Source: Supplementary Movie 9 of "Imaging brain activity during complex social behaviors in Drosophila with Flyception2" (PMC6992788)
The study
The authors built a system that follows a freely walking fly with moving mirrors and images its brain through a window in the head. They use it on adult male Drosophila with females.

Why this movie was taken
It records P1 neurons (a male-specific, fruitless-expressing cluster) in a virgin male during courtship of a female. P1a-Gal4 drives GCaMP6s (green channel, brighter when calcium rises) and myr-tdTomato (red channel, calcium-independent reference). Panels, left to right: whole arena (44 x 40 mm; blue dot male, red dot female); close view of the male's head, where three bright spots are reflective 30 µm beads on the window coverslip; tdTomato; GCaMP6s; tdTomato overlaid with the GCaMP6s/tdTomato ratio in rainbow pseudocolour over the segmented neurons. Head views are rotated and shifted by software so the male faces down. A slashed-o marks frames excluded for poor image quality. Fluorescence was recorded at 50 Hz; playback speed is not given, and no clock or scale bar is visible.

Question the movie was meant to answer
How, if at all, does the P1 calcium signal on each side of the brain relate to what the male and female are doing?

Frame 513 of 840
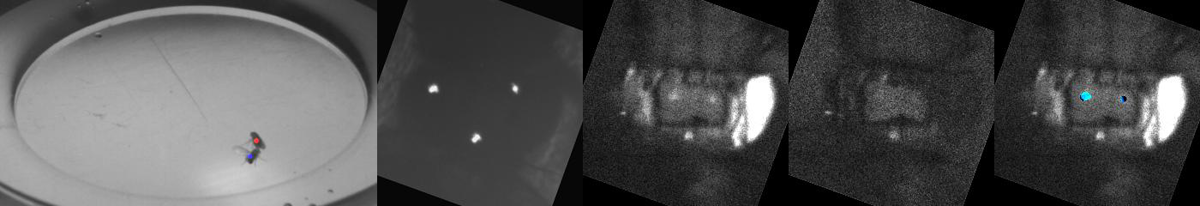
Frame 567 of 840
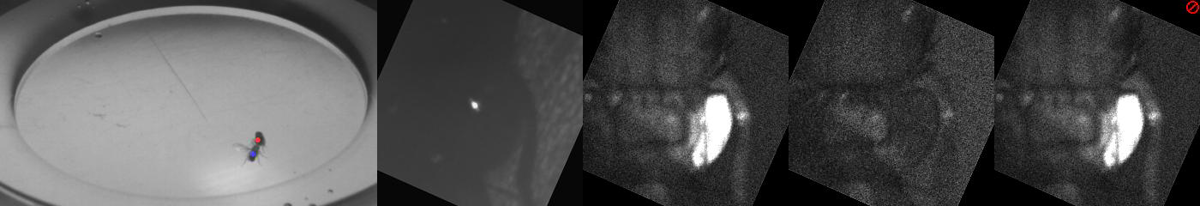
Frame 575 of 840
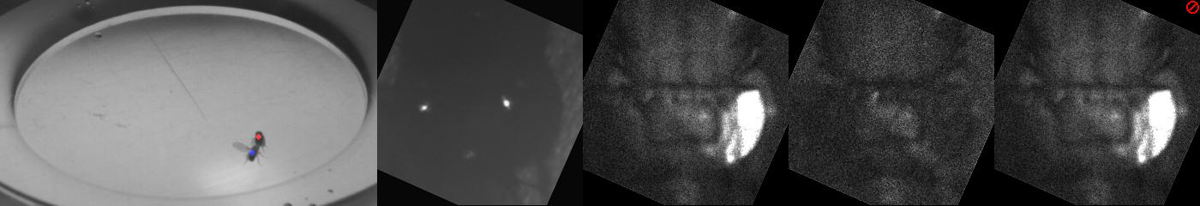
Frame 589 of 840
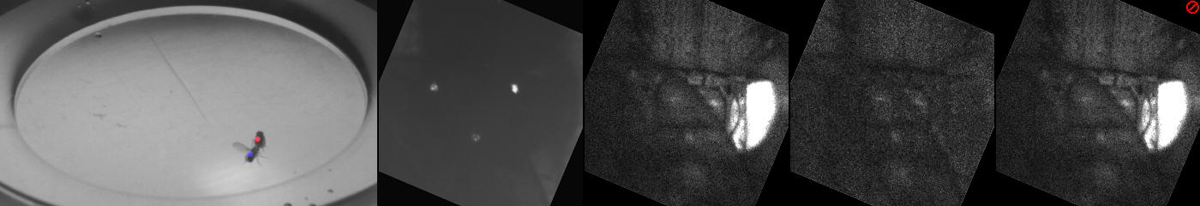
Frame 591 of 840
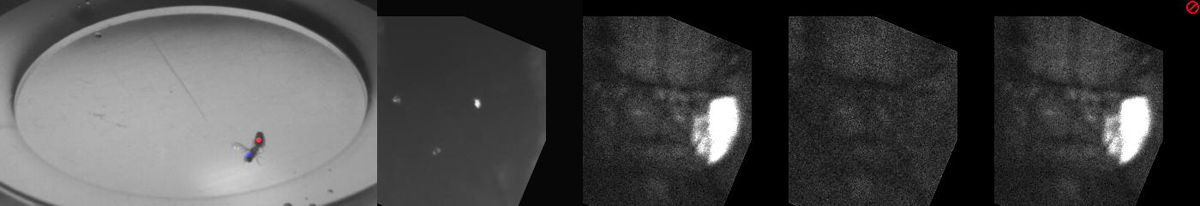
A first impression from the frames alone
P1 calcium and wing extension run out of phase: low when the wing comes out, raised when it folds. The wing comes out and stays out for about 70 frames with P1 low on both sides. Both sides rise only after his head meets the female's rear (scored about 525-551). The wing folds by about 597 with one side still middle to high. The pattern recurs: a wing is out with P1 low at frames 1-47, and two of the clearest sharp-focus high readings (about 144 and 360) come with wings folded. In other studies P1 promotes persistent courtship and song, so slow priming of downstream song circuits could explain the mismatch. A less expected possibility is that P1 is held down while he sings and released at contact or when the wing closes. The 525-551 rise occurred with the wing out, so any such suppression is not absolute.

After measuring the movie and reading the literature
Courtship-neuron signal follows touch, not wing extension
In the few bouts filmed, the courtship-neuron calcium signal was low when the male's wing came out but usually climbed while the wing was still out, after he closed in on the female, and in one encounter it climbed with no wing extension seen.

What could not be tested comes first. All four wing extensions that can be set against P1 (three in Movie 9, one in Movie 12) came with close approach, so wing and contact are separable only in Movie 11, one encounter. Taps and sound are not recorded, and no event statistics were run.

The reader saw a real sequence. P1 was relatively low early in 4 of 4 extensions and higher at or soon after folding in 4 of 4. In the long bout the wing comes out at 441-443 and folds at 595, with both sides low for 70 frames and raised once his head is at the female (0.43/0.25 at 523-551).

'Out of phase' is nevertheless the wrong description. In 3 of 4 extensions P1 climbs while the wing is still out: the first bout followed past frame 47, the late part of the long bout, and Movie 12. The exception is the brief flick at 329-341, where the left side rises only afterwards. In the long bout the low state was inherited from a decay begun near 370, with no consistent step at onset, and P1 falls again after folding with the wing closed. This looks like P1 trailing the wing, not being suppressed by it.

Contact explains the order best, at about 0.7. Left P1 rose after 5 of 5 scored close encounters and right P1 after 4 of 5, including Movie 11, where no wing extension was seen. Against it, nearness alone is not enough: with distance steady over 120-220 and 617-839, P1 falls. A weak rise at 230-290 is also not tied to the sharpest minima. A touch that then adapts would fit, but that is inference. A GFP male is flat and blur does not raise his ratio, so the main rises are calcium; the blurred frames 525-551 and the excluded 553-595 leave the exact upstroke uncertain.

The authors already plot wing bars over these traces and attribute the rise to approach and contact. Elsewhere P1 responds to each tap, female-pheromone neurons excite P1, and P1a is said to set a persistent song-prone state rather than drive song directly. A wing out on a fading signal agrees with that but does not test it.

Side result: the Fig 2b wing bars appear stretched 7-8% against calcium and distance (9.43-12.77 s against 8.82-11.89 s), which understates the lag.

Verdict: sequence confirmed, anti-phase and suppression not supported, basic result already in the paper. This holds for four extensions in two recordings and no wider group.

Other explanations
1. P1 held down while he sings, released at closure or contact (about 0.07). For: flick lower than its neighbours, pooled median lower with wing out. Against: no consistent fall at the long-bout onset; rise with wing out in 3 of 4 epochs; decay after folding. Not excluded for non-contact song: a release-at-contact version is excluded only by the missing drop at onset, one bout.

2. Slow priming: earlier P1 activity leaves a song-prone state, so wing and P1 are loosely coupled (about 0.4, compatible with the best explanation). For: PMC12407689 says P1a activation evokes a persistent elevated-song state, not song directly. Untested here.

3. Optical artefact: about 0.05 for the main rises, higher for 525-551 alone.

4. GCaMP6s delay as the whole cause: about 0.1. It may explain part of the lag in the first bout, flick and Movie 12; it does not easily hide a rise for the 1.4 s of 441-513 (kinetics from established knowledge; inference).

5. Movement or self-motion rather than touch as the trigger: about 0.1; approach and movement co-occur and were not separated.

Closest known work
Nearest: PMC6992788 (source, passages and Fig 2 opened). Same recording and traces with wing bars; states contact-linked rise. Left as new: only the remark that P1 trails the wing in 4 epochs, and the stretched bars.

PMC11540906 (passages opened): P1 calcium in tethered males rises each time he taps a conspecific female; not aligned to wing onset.

PMC4695383 (passages opened): female-pheromone leg neurons excite P1, mAL inhibits it; not recorded in singing males.

PMC12407689 (P1 passages opened): activation of P1 subsets gives stillness, waggling, then song; says P1a does not drive song directly but a persistent song state. Activation, not imaging.

PMC11452343 (P1 passages opened): constant optogenetic drive of a line including P1 gives alternating song types; different cells imaged.

PMC4749567 (search abstract only): P1 activation without wing extension gives a persistent state.

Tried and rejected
- Raw green/red with a neuropil patch as background: left agrees with the hue; right goes negative, so hue was used.
- Exponential extrapolation across wing onset: opposite signs on the two sides, supports no step.
- Strip wing detector: clean after frame 340 only; earlier wing states scored by eye.
- Pooled medians: lower with wing out, in the reader's favour, but from three autocorrelated epochs; no significance claimed.
- Pooled near-far comparison: goes against simple nearness, ratio is higher far than near in Movies 11 (0.26 against 0.15) and 12 (0.39 against 0.35), as expected if P1 outlasts contact, but not proof of it.
- Not run: event-aligned statistics, lag correlation.

